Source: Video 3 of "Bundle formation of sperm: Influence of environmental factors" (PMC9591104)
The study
The authors thaw cryopreserved bull semen and film the sperm in vitro, testing how fluid viscosity, swim-up selection, time after thawing and capacitating additives (bovine serum albumin) affect the grouping of sperm into bundles.

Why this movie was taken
It is a representative example of a bundle of four cells, one of a series with different cell numbers. Single-panel phase contrast, inverted microscope, 20x objective; no fluorescent marker, so grey levels do not report a molecule. Single sperm may also be in the field. The medium, viscosity and time after thawing are not stated for this movie. The supplement gives 100 frames per second, played 5x slower than real time (20 fps); the methods give 200 frames per second for 2 s, so the true frame interval (10 or 5 ms) is unsure. The file has 400 frames. No clock or scale bar is visible in the frames seen.

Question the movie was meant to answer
How are the cells of a four-cell bundle arranged, and how do their flagella and the bundle as a whole move?

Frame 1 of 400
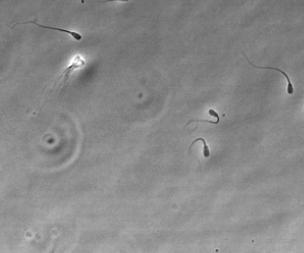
Bull sperm are self-propelled cells: a flat, paddle-shaped head carries the DNA, a mitochondria-wrapped midpiece joins it to the flagellum, and dynein motors along the axoneme slide microtubule doublets to send bending waves toward the tip, pushing the cell head-first. When sperm stick together or become hydrodynamically coupled, several flagella drive one shared load, and thrust depends on whether the beats align and synchronise. The movie asks how four such cells are arranged and move together.

Here the bundle has its heads packed into one cluster while its flagella trail from the same side as a loose, roughly parallel brush, so their thrusts could add. The heads shine brightly where single heads look dark, probably because they are stacked, tilted or lie off the focal plane; I can separate only about three flagella, so the count of four comes from the authors.

The solitary sperm nearby provide a comparison. Two have long, gently curved tails, while two more are strongly bent, one with a hairpin just behind the head. That could be a deep beat or a fixed bend from freeze-thaw or osmotic damage, which is common in thawed semen. One frame cannot show which cells are beating, or whether the bundle is swimming.

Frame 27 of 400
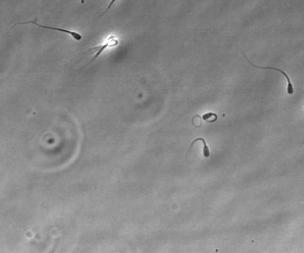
The bundle is swimming as one unit: its packed heads lead toward the motionless neighbour and past it, covering nearly four head lengths in 26 frames (0.13 or 0.26 s), with the flagella trailing behind. Their summed thrust is therefore net forward, but not quite straight, because the heading already swings about 20 degrees to the bundle's right. The tails splay and draw into a strand in regular alternation, splayed at 8, 12, 15, 19 and 23 and closed at 6, 10, 17 and 21. Flagella held at the heads but free behind could do this by beating at one tempo with differing phases. The head outlines also rearrange, probably because the bundle rolls or rocks with each beat.

The hairpin cell did not have a fixed bend, at least along most of its tail. It curls within about ten frames into a loop against its head plus a distal ring, then holds that shape, suggesting a stalled bend rather than steady beating. The hooked cell keeps its proximal curve while its distal tail flicks. Both long-tailed cells stay put with unchanged tails, so they are immotile over this interval. At the field edge another sperm head flicks into view at frames 3, 8 and 13, a beat of about five frames.

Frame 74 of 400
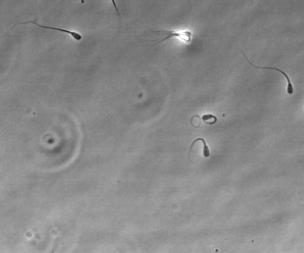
The bundle keeps swimming as one body at a steady pace, about seven head lengths in 47 frames. Taking a bull sperm head as about 10 µm, that is roughly 155 µm/s at 100 fps or 310 at 200 fps. Single bull sperm average about 70 µm/s in low-viscosity medium [PMC4031982], so the lower value is more plausible. The path curves gently and steadily to the bundle's right, by roughly 30 degrees over the interval, so sideways forces do not fully cancel. The tails fan out about every three to four frames, for example at 35, 39, 42, 46, 58, 62 and 69, and close or run parallel between, while the heads stay packed. This suggests tight coupling at the heads and a shared tempo behind, with phases that differ from tail to tail.

The coiled cell corrects my stalled-bend reading: it springs fully open at frames 58-62, its tail stretching out as at frame 1 while the bend behind the head persists, and the loop and ring re-form by about frame 70. Its axoneme probably still generates force, but its curled shape yields no progress. At the field edge, a flagellum swings repeatedly without advancing, and its mean direction rotates by about a right angle, as if the cell pivots about a fixed point.

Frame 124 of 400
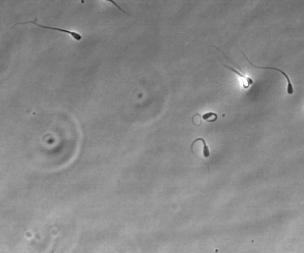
The bundle's rightward curve becomes conspicuous: its heading rotates about 50 degrees in 50 frames, and the flagella swing round behind the heads. It still covers seven to eight head lengths, so the turn costs little speed. The turn was under way long before the heads pass the immotile neighbour's tail, so contact did not cause it, and that tail keeps its shape as the bundle goes by. More likely the summed thrust is off-centre, from uneven beats or asymmetric head packing, giving a net torque, or a nearby surface acts on the beating tails.

The flagella keep opening and closing about every four frames through the turn, splaying at 82, 85, 89, 97, 101, 105 and 109 and trailing as two or three near-parallel strands between. The turn therefore does not need a fixed or newly aligned arrangement of tails.

The coiled cell tightens gradually until about frame 100 and is then almost still, so its openings are separated by long quiet spells. The edge cell goes on pivoting: its flagellum swings from pointing straight into the field to lying along the border, and its head shows at the edge by frames 116-120, pointing the opposite way from where it first appeared.

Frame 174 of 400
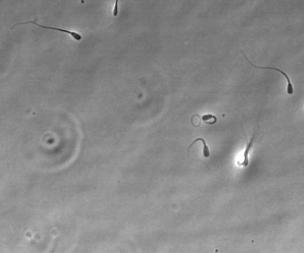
The bundle keeps turning to its right: by frame 174 its heading has rotated nearly another 60 degrees, while it again covers about seven and a half head lengths in 50 frames. A steady turn in the same sense, now well clear of the immotile neighbour, supports a lasting imbalance in thrust or head packing rather than a passing bump. A nearby surface could also favour curved swimming, but depth is not resolved here.

The heads stay packed while the tails separate into three strands, fan out near frame 157 (possibly showing the fourth), then close into one by frame 174, within the same three-to-four-frame rhythm. The turn therefore does not require a fixed tail arrangement.

The coiled cell springs open at frames 154-158, its tail stretching out while the bend behind the head persists, and is recoiled by frame 166. Its proximal bend may be fixed, with the rest still flexing. At the field edge a whole head now stays in view with its tail behind it, and swings from pointing along the border to pointing into the field. It turns to its left, opposite to the bundle, around a point close behind the head, so the cell is probably stuck there and driven round by its own beat. Bull sperm tethered to glass often rotate in this way [PMC8387022].

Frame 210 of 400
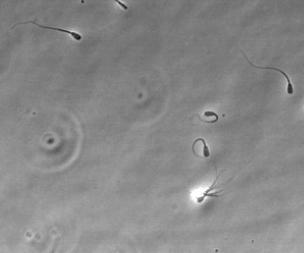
The bundle keeps turning to its right, its heading rotating roughly another 40 degrees as it passes the hooked cell. It covers five to six head lengths in 36 frames, close to its earlier speed, so the turning bias persists without obvious loss of propulsion. Its flagella alternate between two main strands and wider splays, tight at the heads and free behind. By frame 210 up to four filaments lie behind the compact heads, but one of them probably belongs to the hooked cell, whose fine tail tip was already visible beside its head in frames 3-14, before the bundle came near. The count of four therefore still rests on the authors.

The hooked cell's distal tail bends inward between about frames 195 and 210, nearly closing a loop. The coiled cell stays wound until frame 209, when its distal ring disappears and its head shifts. Passing flow could contribute, but both showed the same activity when the bundle was far away, so intermittent beating is likelier. At the field edge, the visible head sways with each beat and turns further to its left, still without progress, as expected of a cell pivoting about a stuck point.

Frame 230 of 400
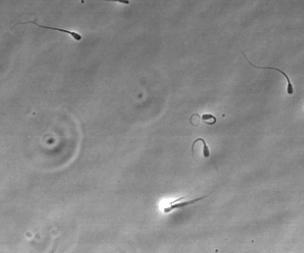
The bundle keeps curving to its right at its usual rate, its heading rotating nearly 20 degrees in 20 frames while it covers three to four head lengths. Its flagella repeatedly gather and splay about every three to four frames, and by frame 230 lie as one thick strand with a thinner one beside it. Hydrodynamic attraction could draw them together, though a roll could also superimpose them. A thin filament that had overlapped the tails stays beside the hooked cell as the bundle leaves, which fits that cell's own tail tip.

The coiled cell springs open by frames 211-213, pivoting its head, and is recoiled by frame 220. This repeats after the bundle has passed, favouring intermittent axonemal activity over passing flow. The edge cell's head tilts to and fro about every five frames (20 or 40 Hz) and turns further to its left until it lies along the border, yet stays nearly in place, so it is probably tethered.

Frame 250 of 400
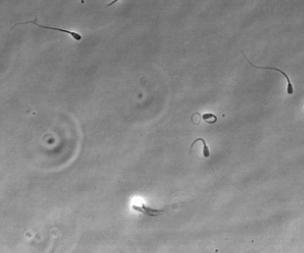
The bundle swims on at about its earlier pace, roughly three head lengths in 20 frames, and still veers to its right. Its path and the line of its flagella both rotate by some 20-30 degrees, so this is true steering and not only bending of the tails. The tails work out of step: at frame 233 two bow apart and rejoin distally, at 237 at least three separate, and by 250 they curve together toward the other side. From frame 240 their distal parts blur while the proximal parts stay sharp, suggesting that the tails leave the focal plane as the bundle pitches or rolls.

The hooked cell's fine filament shows clearly beside its head at frame 237, well behind the bundle, then fades as the hook opens. This strengthens its reading as that cell's own tail tip. The coiled cell stays curled, slowly tightening. The edge cell keeps its five-frame beat while it pivots: its head slips out past the border after frame 243 and its tail now reaches into view on the other side.

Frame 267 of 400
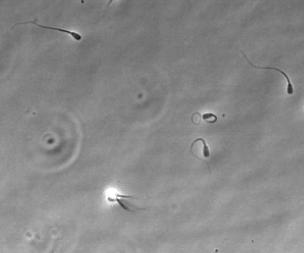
The bundle keeps its propulsion and its rightward bias: it covers nearly three head lengths in 17 frames, about its earlier pace, while its path bends to its right by very roughly 10-15 degrees, the same steady curve as before. The flagella draw into a short, thick strand at frame 253, divide into two by 259, merge again by 261 and fork widely by 267. Tightly coupled heads carrying tails that beat as two loose subgroups would explain this, though a roll could superimpose separate tails. The visible tails look short for bull flagella, so their distal parts probably still leave the focal plane.

The hooked cell opens and recloses, and at frame 267 its filament again shows beyond the head, with the bundle far away; it is almost certainly its own tail tip. The coiled cell stays curled.

The edge flagellum lies flat near frames 253, 259 and 264 and steeper between, again about five frames per beat (20 or 40 Hz).

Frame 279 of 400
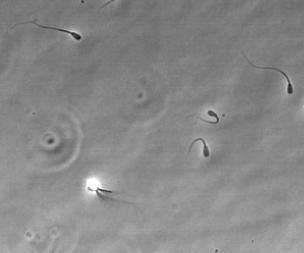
The bundle's heads rock in time with its flagella, as expected when head packing is tight and the summed beat pushes sideways as well as forward. It advances about two head lengths in 12 frames, its usual pace, but in a zigzag, with only a slight right turn resolved beneath the wobble. The tails bunch obliquely at 269-270, 273 and 277 and fan or spread at 272, 276 and 279, a repeat of three to four frames (roughly 30 or 60 Hz). Free bovine flagella beat at about 24-26 Hz [PMC6199306], so 100 fps looks likelier. The tails may thus share a rhythm while differing in phase, or the whole bundle may be rocking.

The coiled cell springs open again at frames 278-279, keeping its proximal bend. It last did so about 66 frames earlier, after a quiet, slowly tightening interval, which suggests that its tail repeatedly builds up and releases a bend. The hooked cell opens more slowly, from 271 to 279. The edge cell shows a thin, tapering flagellum, steep at 271 and 277, roughly fitting its five-frame beat.

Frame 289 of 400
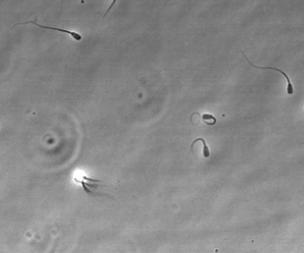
The bundle swims at its usual pace, about one and a half head lengths in 10 frames. Its path stays uneven, with heads that stay tightly packed being pushed sideways as well as forward. The flagella spread at frames 279, 282-283, 286 and 289 and gather obliquely at 281, 284 and 287, again a repeat of three to four frames (roughly 30 or 60 Hz). At 284 and 287 the visible tails also shorten, so rolling or pitching out of focus probably contributes. By frame 289 at least three strands, perhaps four, fan out with no neighbour's tail overlapping, supporting the count better than frame 210 did.

The coiled cell rewinds in order: its distal ring returns by 284, then its proximal loop closes against the head by 289, as intermittent axonemal bending would produce. The edge flagellum lies oblique at 279, 284 and 289 and steep at 281–282 and 286–287, firmly supporting a five-frame beat (20 or 40 Hz).

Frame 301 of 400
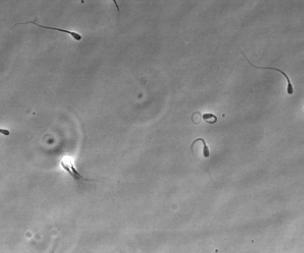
The bundle keeps swimming as one unit, advancing nearly two head lengths in 12 frames, its usual pace, while its heading and tail axis rotate roughly 15 degrees in the continuing right turn. The flagella fan at frames 289, 292-293, 296, 300 and 303 and draw together between, so the beat stays at three to four frames (roughly 30 or 60 Hz). The tails separate and gather within this rhythm, consistent with partial rather than fixed synchrony.

A single motile sperm enters head-first beyond the bundle, progressing about one head length in 10 frames. Its head rocks sideways with a similar repeat of about three and a half frames, the yaw expected as each bend pushes the head aside. The bundle's tempo may therefore be close to that of one free cell, and grouping need not change beat frequency.

The coiled cell stays wound. The edge flagellum still fits its five-frame beat.

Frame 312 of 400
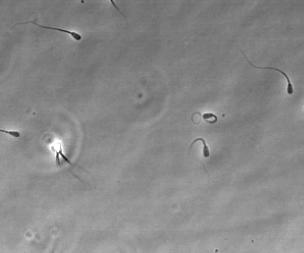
The bundle is outrunning the free sperm entering behind it: its heads advance nearly two head lengths in 11 frames, against about one for the single cell. Four flagella pushing one compact load could give this advantage, but one comparison cell that may simply be slow cannot show that grouping causes it.

The packed heads rock sideways, stepping back near frame 310, while the tail axis steepens behind them, continuing the rightward turn. The tails run close and converge distally at frames 301, 305 and 310, and splay at 303, 306, 309 and 312-313, a repeat of about three to three and a half frames. By 312 the splay shows three or four strands with no neighbour's tail nearby.

The single cell's head rocks about every three and a half frames, so both keep much the same tempo, and a faster beat does not explain the bundle's lead. The coiled cell stays wound.

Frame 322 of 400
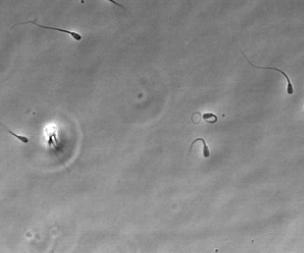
The bundle still swims as one unit, advancing nearly two head lengths in 10 frames, close to its usual pace. Its tail axis steepens, as the continuing rightward turn would predict. As it crosses a stationary, out-of-focus ringed object, the heads' bright patch broadens and the visible tails shorten from long filaments at frame 312 to blurred stubs by 322. Overlap with that object probably hides much of the tails, so the flagella need not have stopped, curled or left the focal plane.

Before fading, the tails lie close at frame 314, form two strands at 315, fan into three or four at 319 and bunch again at 320. This again fits tightly held heads with imperfectly synchronised beats.

The single sperm advances about one head length and narrows its gap to the bundle to roughly two, without contact. Its head keeps rocking about every three and a half frames. The edge flagellum keeps its five-frame rhythm; the coiled cell stays wound.

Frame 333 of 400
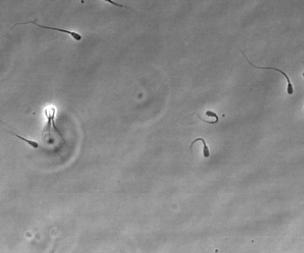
The bundle keeps swimming as one body, its heads advancing just under two head lengths in 11 frames, close to its usual pace, and its tail axis swings almost into line behind them. As it leaves, the ring with a dark centre that its tails had crossed is uncovered in place, which supports overlap as the main reason the tails looked short.

The flagella run as two close strands at frame 327, splay into a V at 329, draw together at 331, and by 333 converge just behind the heads before fanning again. The head cluster looks paired, so these may be two subgroups held together in front but beating with differing phase, though four cells cannot be separated here.

The single sperm advances about one head length on a path crossing behind the bundle, without contact. The coiled cell uncoils between 331 and 333, keeping its proximal bend, and the edge flagellum keeps its five-frame beat.

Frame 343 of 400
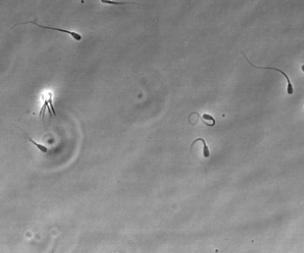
The bundle keeps its heads packed while its tails divide into two loose groups, consistent with tight coupling in front and only partial synchrony behind. The flagella splay at frames 336, 340 and 343, gather into one thick strand at 338 and form two at 341, a repeat of roughly three to four frames. At 343 about four strands fan out, two on each side, giving a good match to the authors' count. Their visible ends are still short after clearing the ring's centre, so leaving the focal plane probably contributes, alongside overlap. The bundle advances a little over one and a half head lengths, its usual pace, and goes on turning right by roughly 10 degrees.

The single sperm covers about one head length, its head rocking, and the gap widens: it crosses behind rather than joining.

The coiled cell pivots its head and opens most widely at about 334-335, then re-forms its distal ring by 340. This time the proximal loop does not close against the head: at 343 the cell is still half open, unlike its earlier rewinds. The edge flagellum's poses match at 333, 338 and 343, confirming its five-frame rhythm.

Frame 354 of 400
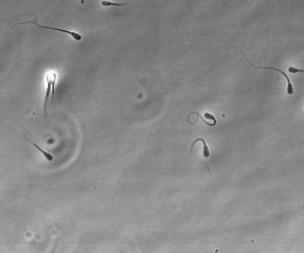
The bundle still swims as one body, its heads covering nearly two head lengths in 11 frames, its usual pace. Its distal flagella come back into view: a filament curves far behind the heads at 349 and 352, and the longest strand at 354 trails about four head lengths. The short tails at 343 were therefore probably in part a focal-depth effect, as expected if the bundle rolls or pitches.

The heads lean at 349 and 352 and straighten at 350 and 354. The single sperm's head is steep at 345, 349 and 352. Both fit a three-to-four-frame beat (roughly 30 or 60 Hz), so bundle and free cell still keep a similar tempo.

Another motile sperm enters beside the long-tailed immotile cell. Its head flashes bright at 345–347, then darkens, probably as the flat head rolls through edge-on. Tilted heads could likewise contribute to the bundle's lasting brightness.

The edge flagellum again joins a head that turns about its own neck region without advancing, supporting tethering. The coiled cell stays half open.

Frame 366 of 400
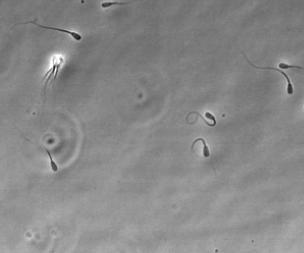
The bundle keeps swimming as one body and still veers to its right, its heads covering about one and three-quarter head lengths in 12 frames, its usual pace. The heads are upright at 354, 358 and 362 and lean at 356, 360 and 364, and the tails fan at 355, 359, 363 and 367, so the beat now repeats every four frames (25 or 50 Hz). In the leaning phase the flagella converge just behind the heads and fan out distally; in between they run as separate strands. This fits tails sharing a rhythm but not a phase, or a rocking, rolling cluster. By 366 about four trail free of overlap.

The newcomer's flagellum also alternates on a four-frame pattern, so the bundle keeps a similar tempo to a free cell. It reaches the immotile cell's tail, which keeps its shape. The other free sperm swims away from the bundle, uncaptured, its own path also bending to the right.

The edge cell beats every five to six frames, still turning to its left in place. The coiled cell remains half open.

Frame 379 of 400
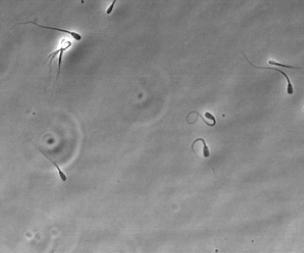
The bundle's flagella settle into a clearly repeating pattern, with a stable phase relationship rather than random splaying. At 373 and 377 two near-parallel strands trail behind paired head outlines. At 371, 375 and 379 one straight, thick strand separates from a fan of thinner, curved tails. Two subgroups beating at one tempo with a phase offset would explain this, but so would a packed cluster rolling or rocking each beat. The pattern returns every four frames (25 or 50 Hz).

The heads advance nearly two head lengths in 13 frames, slightly below the usual pace, and nearly reach the immotile cell's head by 379. That cell has not moved, and contact is not resolved.

The newcomer's head alternates between broad and thin with a bright rim, supporting rolling. It makes little headway between about 369 and 377, when its head overlaps the other immotile cell's tail, perhaps held back by contact or by slipping over it, and it does not displace that tail. The edge cell is steep at 368, 373 and 379, so it beats every five to six frames, still without progress. The coiled cell stays half open.

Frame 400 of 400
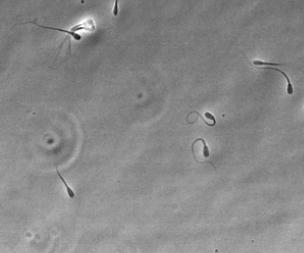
The bundle crosses the immotile cell without splitting, capturing it or slowing down. Its packed heads cover about three head lengths in 21 frames, its usual pace, overlapping the immotile head at 386-389 and emerging beyond it by 393. The immotile cell keeps its place and shape, so the bundle probably passes at another depth or the cell is stuck to the glass.

The bundle also keeps turning right. By 400 its flagella bend sharply where they cross the immotile neck: this may be a beat, or brief drag there. Two main strands show at 393, one at 397, and a splay at 400, behind heads that again look paired.

Both free swimmers cover about two head lengths, so the bundle now outpaces two single cells, which is suggestive but too few to credit to grouping. The newcomer picks up speed again and passes the immotile tail.

The hooked cell's tail now runs almost continuously past its head into the fine filament, confirming that as its own tip. The coiled cell has stayed half open since frame 340, its ring formed but its proximal loop never closed against the head; the edge cell swings without clear progress.

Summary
Bull sperm push themselves with dynein-driven bending waves. In this bundle, several flagella drive one compact load of packed heads. The bundle swam as one body for all 400 frames (4 s at 100 fps, 2 s at 200 fps), at about 0.15 head lengths per frame. With 10 µm heads, that is roughly 155 or 310 µm/s. The bundle's beat of three to four frames is roughly 25-33 Hz at 100 fps. Free bovine flagella beat at about 24-26 Hz [PMC6199306], so 100 fps is far likelier, although 400 frames exactly matches 200 fps for 2 s.

Its path curved to the right from the start, at nearly 0.9 degrees per frame. It traced almost a full circle of about 95 µm radius and ended about four head lengths from where it began. Throughout, the tails splayed and gathered every three to four frames. At frames 386-393 the bundle crossed an immotile cell without splitting or capturing it. A coiled cell repeatedly sprang open, a hooked cell flexed, a probably tethered cell at the field edge pivoted to its left about once every 220 frames, and two free sperm entered late.

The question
The movie answers partly. The arrangement is clear: heads are packed in front, flagella trail from one side and move freely behind (frames 1, 289, 333). The bundle clearly swims head-first as a unit and circles to the right (compare 1, 74, 174, 289, 400).

The tails are neither locked together nor independent. They keep a similar tempo but often separate into two subgroups with different phases (371-379), though a rolling cluster could look similar. About four strands appear at 289, 343 and 366. Frame 210 is weaker because the hooked cell's tail tip overlaps. The movie does not resolve four individual heads, what joins them, each flagellum's beat, or absolute speed and frequency.

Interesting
1. *The bundle circles steadily to one side.* The free cell that crossed behind it turns right with almost the same curvature, and the three-cell bundle in the authors' companion movie also loops right, so the bias need not come from lopsided head packing. The pivoting edge cell turns left, so a single flow does not impose it. Single bull sperm that do not roll swim in circles because their beat is asymmetric [PMC8387022]; unequal flagella or a nearby surface could do the same here. The turning is certain; the cause is unknown. Test: track many bundles in 3D, near and far from glass, and compare their handedness with that of single cells.

2. *The bundle travels faster than the free sperm at a similar tempo.* Between frames 333 and 400 it moved about 1.6 times as fast as the free cell that crossed behind it, while both rocked every three to four frames. Summed thrust could explain this, or the free cells may be slow. Confidence is low with two comparison cells. Test: measure matched bundles and singles, including cells before joining and after leaving.

3. *The coiled sperm repeatedly snaps open and rewinds while its proximal bend persists.* It opens most widely at about frames 61, 156, 212, 279 and 334, within a few frames each time. The first four times it rewinds within about ten frames and tightens slowly for tens more; after the last it stays half open. This looks like a tail that builds up a bend until it slips free. Its axoneme may still work behind a fixed, perhaps freeze- or osmotically damaged, midpiece. The motion is clear; the damage is a guess. Test: combine high-speed imaging with membrane, mitochondrial and calcium dyes, and compare fresh with thawed semen.

